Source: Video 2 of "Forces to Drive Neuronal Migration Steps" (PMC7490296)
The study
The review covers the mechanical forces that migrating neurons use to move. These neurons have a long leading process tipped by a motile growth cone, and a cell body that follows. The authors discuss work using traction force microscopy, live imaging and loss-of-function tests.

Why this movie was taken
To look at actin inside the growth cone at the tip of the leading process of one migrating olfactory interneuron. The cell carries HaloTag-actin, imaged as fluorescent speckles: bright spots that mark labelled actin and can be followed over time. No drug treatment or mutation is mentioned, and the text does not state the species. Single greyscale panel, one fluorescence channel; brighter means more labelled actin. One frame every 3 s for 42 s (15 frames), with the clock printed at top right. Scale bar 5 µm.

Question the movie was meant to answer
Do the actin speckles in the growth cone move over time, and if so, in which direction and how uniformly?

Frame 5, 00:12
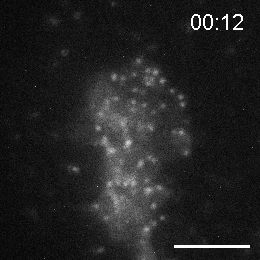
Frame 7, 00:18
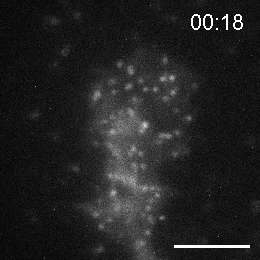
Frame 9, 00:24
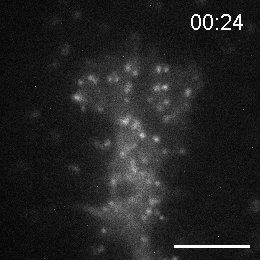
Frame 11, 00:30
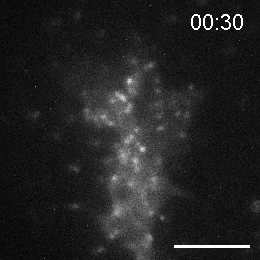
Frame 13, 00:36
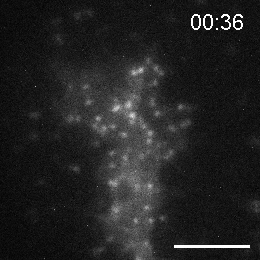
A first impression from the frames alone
The same piece of actin network accelerates progressively just before its flank withdraws. Frames: the rear speckle pair keeps its side-by-side spacing (about half a micrometre) from 00:18 to 00:27. Its 3 s steps lengthen in turn, by my rough reading from about 0.25-0.35 to 0.45 to 0.65-0.7 µm. The flank then loses its haze and pulls in by 00:33. Because the same marked network is followed, the rise is hard to explain by picking different speckles at each time. Established: in clutch models, flow speeds up when actin-adhesion links fail, and an edge retracts when flow exceeds assembly. Inference: gradual acceleration could be progressive loss of links that share load, with retraction following. A rise in pulling force would look the same.

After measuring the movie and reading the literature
Actin flow surges as a flank withdraws
In one migrating neuron's growth cone, backward actin flow about doubled within 9 seconds on both flanks; the right flank pulled in by about 2 µm as its edge apparently stopped gaining actin, while the left flank first advanced and then pulled in only briefly.

What cannot be tested comes first: this is one cell and one sustained flank withdrawal, with no force, adhesion, myosin or membrane signal, so the cause stays open.

A growth cone's edge advances when actin is added faster than the network slides back. The first reader saw one marked piece of network speed up before its flank withdrew, and proposed gradual loss of clutch links.

The acceleration is real. Two side-by-side speckles keep a spacing of 0.52-0.56 µm while their 3 s steps rise from 0.24-0.30 to 0.31-0.34, 0.41-0.46 and 0.66-0.68 µm. Neighbours agree: five of five speckles rise at 8→9, four of four at 9→10. Background shift is zero and synthetic shifts are recovered. The second pair gives only one step.

The proposed order does not hold on that flank. The right edge slowed from +12 to +3 px at 7→8, with flow still near baseline, stalled at 8→9 and retreated 10-13 px per frame from 9→10, in four of four lanes at first. That is close to the network's own 10-12 px. Edge motion plus flow fell from about 13-17 px to near zero. Apparent assembly therefore failed with, or before, the rise in flow.

Nor was the surge local. The left flank and middle also reached 0.72-0.74 and 0.69-0.73 µm at 9→10; the neck rose less securely and the base changed little. The left edge meanwhile advanced by a median of 4.5 px, with one of five lanes retreating. One frame later it retreated about 6 px in all five lanes, then recovered. This counts partly for the first reader: fast flow may bring on a brief withdrawal with a lag. It also shows that equal flow did not produce equal loss, since the right lost about 35 px. The left edge is diffuse and noisy.

My reading is a front-wide surge plus local failure of assembly on the right, about 55%. Clutch slip and stronger pull cannot be separated as the source. Lifting out of focus may contribute from frame 11, when speckles fade.

The paper reports that flow exists. Its Fig 2C kymograph follows two of these speckles over frames 5-9 along a straight line and ends one frame before the large step. Figs 1 and 3 are schematics. The 2018 original was not available to me.

The nearest opened work shows growth cones retracting when assembly is blocked and flow continues. What remains is a new case of a known kind. Needed: more cells, 0.5-1 s frames, a membrane marker and traction microscopy.

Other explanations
1. Progressive clutch loss, then retraction (first reader): about 20%. For: smooth rise over two intervals in the same speckles; the left flank's brief withdrawal comes one frame after its fastest flow. Against: the right edge slows first; middle and left speed up too. No adhesion or force marker. Front-wide clutch slip could also be the source of the surge in my reading.
2. Stronger myosin pull as the source of the surge: inseparable from clutch loss here. Front-wide timing fits a central pull; untested.
3. Loss of peripheral network comes first and lets flow speed up: about 10% alone. For: right edge slows first; PMC4713067 cites Arp2/3 inhibition giving retraction with faster flow. Against: the left sped up while its edge advanced.
4. Ruffle or lift out of focus: about 10%. For: R2 amplitude 90 to 18 and L 79 to 47 at frame 11; haze falls frames 9-12; the left haze spreads diffusely, so its edge may be out of focus. Against: speckles stay bright with near-constant spacing through frames 7-10 on the right.
5. Drift, mismatch or uneven frame timing: under 5%. Drift zero, constellation kept. Timing cannot make the right edge reverse or give unequal regional ratios, but true frame intervals cannot be checked.

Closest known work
Nearest, opened by passages: PMC3281045, Aplysia growth cones. Same: retraction attributed to reduced edge assembly plus continued myosin-driven flow. Differs: jasplakinolide, minutes, flow slows. Left as possibly new: an untreated event in a migrating neuron, with flow rising in the same speckles within 6-9 s.
Also opened by passages: PMC4713067, spontaneous lamellipodial protrusion/retraction cycles in DRG growth cones; cites Arp2/3 inhibition with retraction and faster flow; no same-speckle acceleration in the passages read. PMC2535565, adhesions switch fast to slow flow in non-neuronal cells; converse transition. PMC10875621, same clutch system; mean HaloTag-actin flow 4.5 (polylysine) and 2.3 µm/min (netrin-1) in axonal growth cones; averages only. PMC6225807, model in which clutch engagement slows flow and favours protrusion.
Listing only: PMC3765355.

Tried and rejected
Drift: zero in every interval; a first phase-correlation attempt failed on a version error. Mismatch: rejected. My earlier statement that the left flank did not withdraw was too strong: the extra lane test shows a brief retreat at 10→11 in 5 of 5 lanes. The earlier left advance of about 8 px at 9→10 was reduced to a lane median of 4.5 px. Not used: front pair after frame 9, R2 at frame 11 (amplitude 18), L at frame 7, Q2 at frame 5 (bad fit); base and late right-flank patches (weak matches); inner right lane after frame 11 (new material enters). Left assembly values in a check used right-flank flow and are not relied on.

